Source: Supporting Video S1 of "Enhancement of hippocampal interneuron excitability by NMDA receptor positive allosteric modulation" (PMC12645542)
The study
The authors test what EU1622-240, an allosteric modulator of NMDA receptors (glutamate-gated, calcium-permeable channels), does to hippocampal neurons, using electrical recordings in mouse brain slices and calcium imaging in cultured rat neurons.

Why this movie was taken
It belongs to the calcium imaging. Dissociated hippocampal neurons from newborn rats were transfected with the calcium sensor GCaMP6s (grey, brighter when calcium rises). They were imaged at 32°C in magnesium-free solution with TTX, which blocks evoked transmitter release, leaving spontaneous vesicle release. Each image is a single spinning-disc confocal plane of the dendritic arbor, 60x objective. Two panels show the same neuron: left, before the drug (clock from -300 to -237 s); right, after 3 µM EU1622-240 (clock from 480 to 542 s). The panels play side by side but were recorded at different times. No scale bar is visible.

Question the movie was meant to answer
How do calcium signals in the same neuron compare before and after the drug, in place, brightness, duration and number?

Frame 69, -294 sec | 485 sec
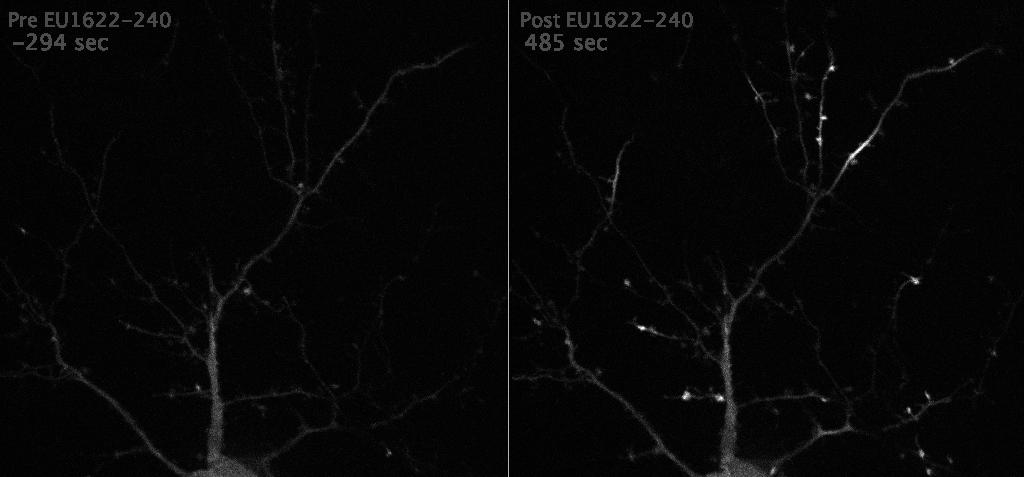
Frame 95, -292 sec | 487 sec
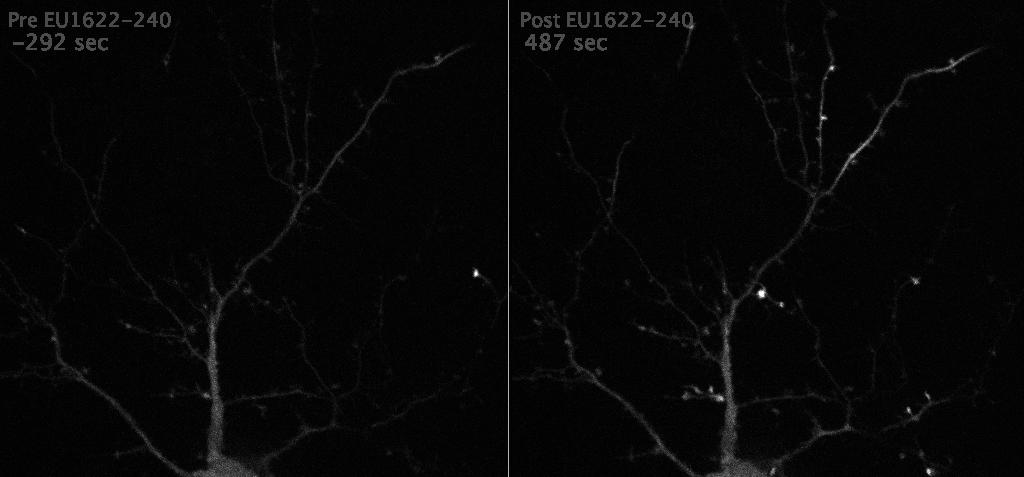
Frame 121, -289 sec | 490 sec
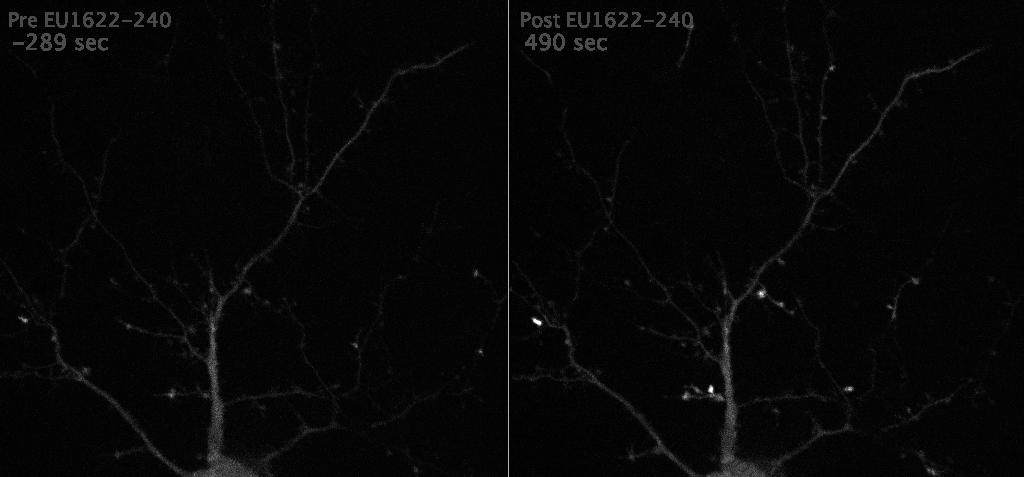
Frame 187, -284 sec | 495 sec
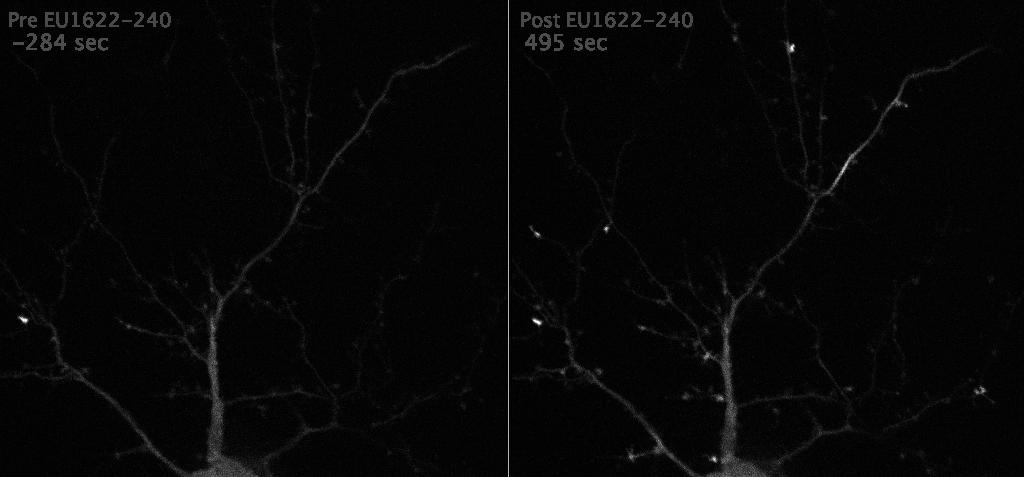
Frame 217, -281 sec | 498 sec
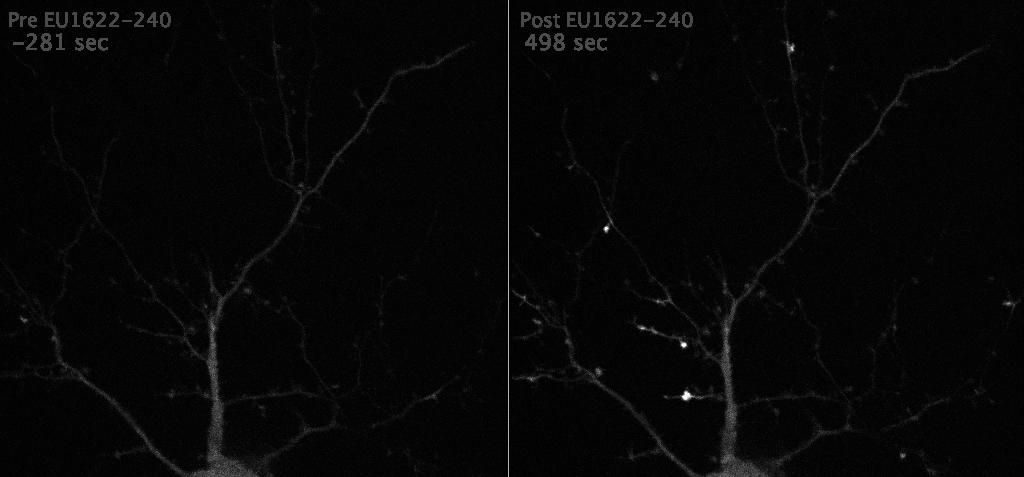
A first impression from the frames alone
A recurrent shaft calcium hot spot that fires before, and often without, a bright spine. Seen: this stretch brightens abruptly near 485, 491-493, 522 and 526 s after the drug and near -258 s before it. At -258 and 526 s the shaft lights before the branch-point spine. A neighbouring spine stays bright from about 514 to 521 s with only weak shaft glow. The 485 s event lies on the other side of that spine from the later ones, so there may be two adjacent sources. Established knowledge: shaft synapses, voltage-gated channels and store release can all raise shaft calcium. Inference: the site is built into this dendrite, the drug is not needed for it, and spine leakage is a poor main explanation. An out-of-focus spine remains the simplest rival.

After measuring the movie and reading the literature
One spot on a dendrite repeatedly flashes calcium
In one nerve cell, a fixed point on one branch flashed with calcium 11 times, 5 before and 6 after the drug, and in 7 of the 11 no nearby visible spine was already bright; a synapse on the branch or on a hidden spine is the likely but untested cause.

The tests that would identify the cause could not be run: this neuron's NMDA receptor block is not in the movie, and there is no z-stack or synaptic staining. What follows is firm on place and order, and inferred on mechanism.

The first reader saw a stretch of thick dendrite that lights up repeatedly, often without a bright spine. The pixels agree. I count 11 events from one source, 5 before and 6 after the drug. Fits place the pre-drug origins at 234.5-236.8 px and the post-drug origins at 238.2-239.9 px, with most of the offset due to the traced path. In 7 of 11 no neighbouring visible spine was already bright; in 4 one was, and two of the 7 lie at the ends of the recording. At -258 s the branch-point spine lights about 0.7 s after the shaft. The reader's second source is also real: the 485 s event begins about 25 px farther out. A visible spine between them leads two other events, so spine leak occurs here but does not explain the main source.

The signal starts on the shaft axis with the shaft's own width and usually widens along it over half a second. Not every event is tidy: one is already wide at onset, and the 526 s event shows both shaft sources almost together with a faint earlier glow on the far side.

Video S2, another field, has one measured shaft site that fires three times from one position at baseline. All rapid rises in that field vanish under APV/MK-801. At the site itself the jump measure separates drug from block poorly, though the peak falls from 4.73 to 1.15.

I favour a synapse on the shaft, about 45%, over a spine hidden above or below it, about 35%. The hidden spine gains from a resting bright bump at the origin in S1 and a punctum in S2. Store amplification is untested and published results differ. Nimodipine is claimed in peer review but absent from the Methods solution.

Figure 7 and the Methods concern resolved spines only. The kind of event is known: PMC13254171 reports dendritic events spreading along processes in this assay, and PMC7039918 shows NMDA receptor-rich shaft synapses. What remains new is one site mapped in the same cell before and after this potentiator.

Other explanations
1. Spine above or below the plane, or stubby (35%, included above). For: one plane; resting bump at the S1 origin; punctum at the S2 site. Against: no excess lateral width or offset at onset (8 onsets), a test that cannot see a spine exactly on the optical axis. Not excluded.
2. Store release as an essential amplifier (about 15%, overlapping). For: dantrolene and ryanodine reduce such transients in another lab's cultures (PMC4534843). Against: no effect on spine amplitude in zero magnesium (PMC6541874). Untested here.
3. L-type channels or a local dendritic spike (about 5%). Authors state in peer review that nimodipine was present, but the Methods solution does not list it. NMDA receptor block in S2 would also stop a spike triggered by those receptors.
4. Leak from a visible spine as the source of the main events (under 5%). Position and order are against it, though in 4 of 11 events such a spine was already bright. It does explain pre 387 and post 285.
5. Spontaneous store release independent of NMDA receptors (about 5%). S2 silence under block is against it, but PMC13254171 finds about 18% of dendritic sites still active in APV, and this S1 site was not tested.
6. Drift, focus or display artefact (under 1%).

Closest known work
Nearest: PMC13254171 (opened). Same: zero magnesium, TTX, cultured neurons; dendritic calcium events that spread one or both ways along the process, mostly APV-sensitive, attributed to spine leak or immature synaptic sites. Left as new: only the mapping of one fixed shaft origin in the same neuron before and after this potentiator.
PMC4542315 (opened): 4-5 day cultures; NMDA-dependent miniature transients in discrete dendritic regions, with hot spots. Younger cells, no potentiator.
PMC7039918 (opened): NMDA receptor-rich excitatory shaft synapses in cultured rat hippocampal neurons, persisting to 21-23 days. Structure, not spontaneous activity.
PMC4534843 (opened): NMDA-dependent, store-amplified spontaneous transients in dendritic regions near boutons.
PMC6541874 (opened): spine transients isolated from dendrite, unaffected by store blockers.
PMC9371948 (opened) and PMC5148599 (opened, a check, no matching passage).
PMC4593176 (abstract only): spine and shaft glutamate synapses coexist in dopamine neurons.

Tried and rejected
One source for all events: rejected; two shaft sources (about 239 and 265 px) and one spine source (about 252 px). Visible spine leak as main cause: rejected for the 239 px source. Widening as a mechanism test: inconclusive; apparent values 11-57 um2/s, one meaningless negative value (pre 141), unknown source duration and uncertain frame rate. Lateral profile as a test for an end-on spine: no excess, but it cannot exclude one. Cluster statistic: set aside, because I added missed events by hand and the test was post hoc. Frame-to-frame jump in S2 as a measure of block: weak on its own (0.83 drug, 0.57 block).

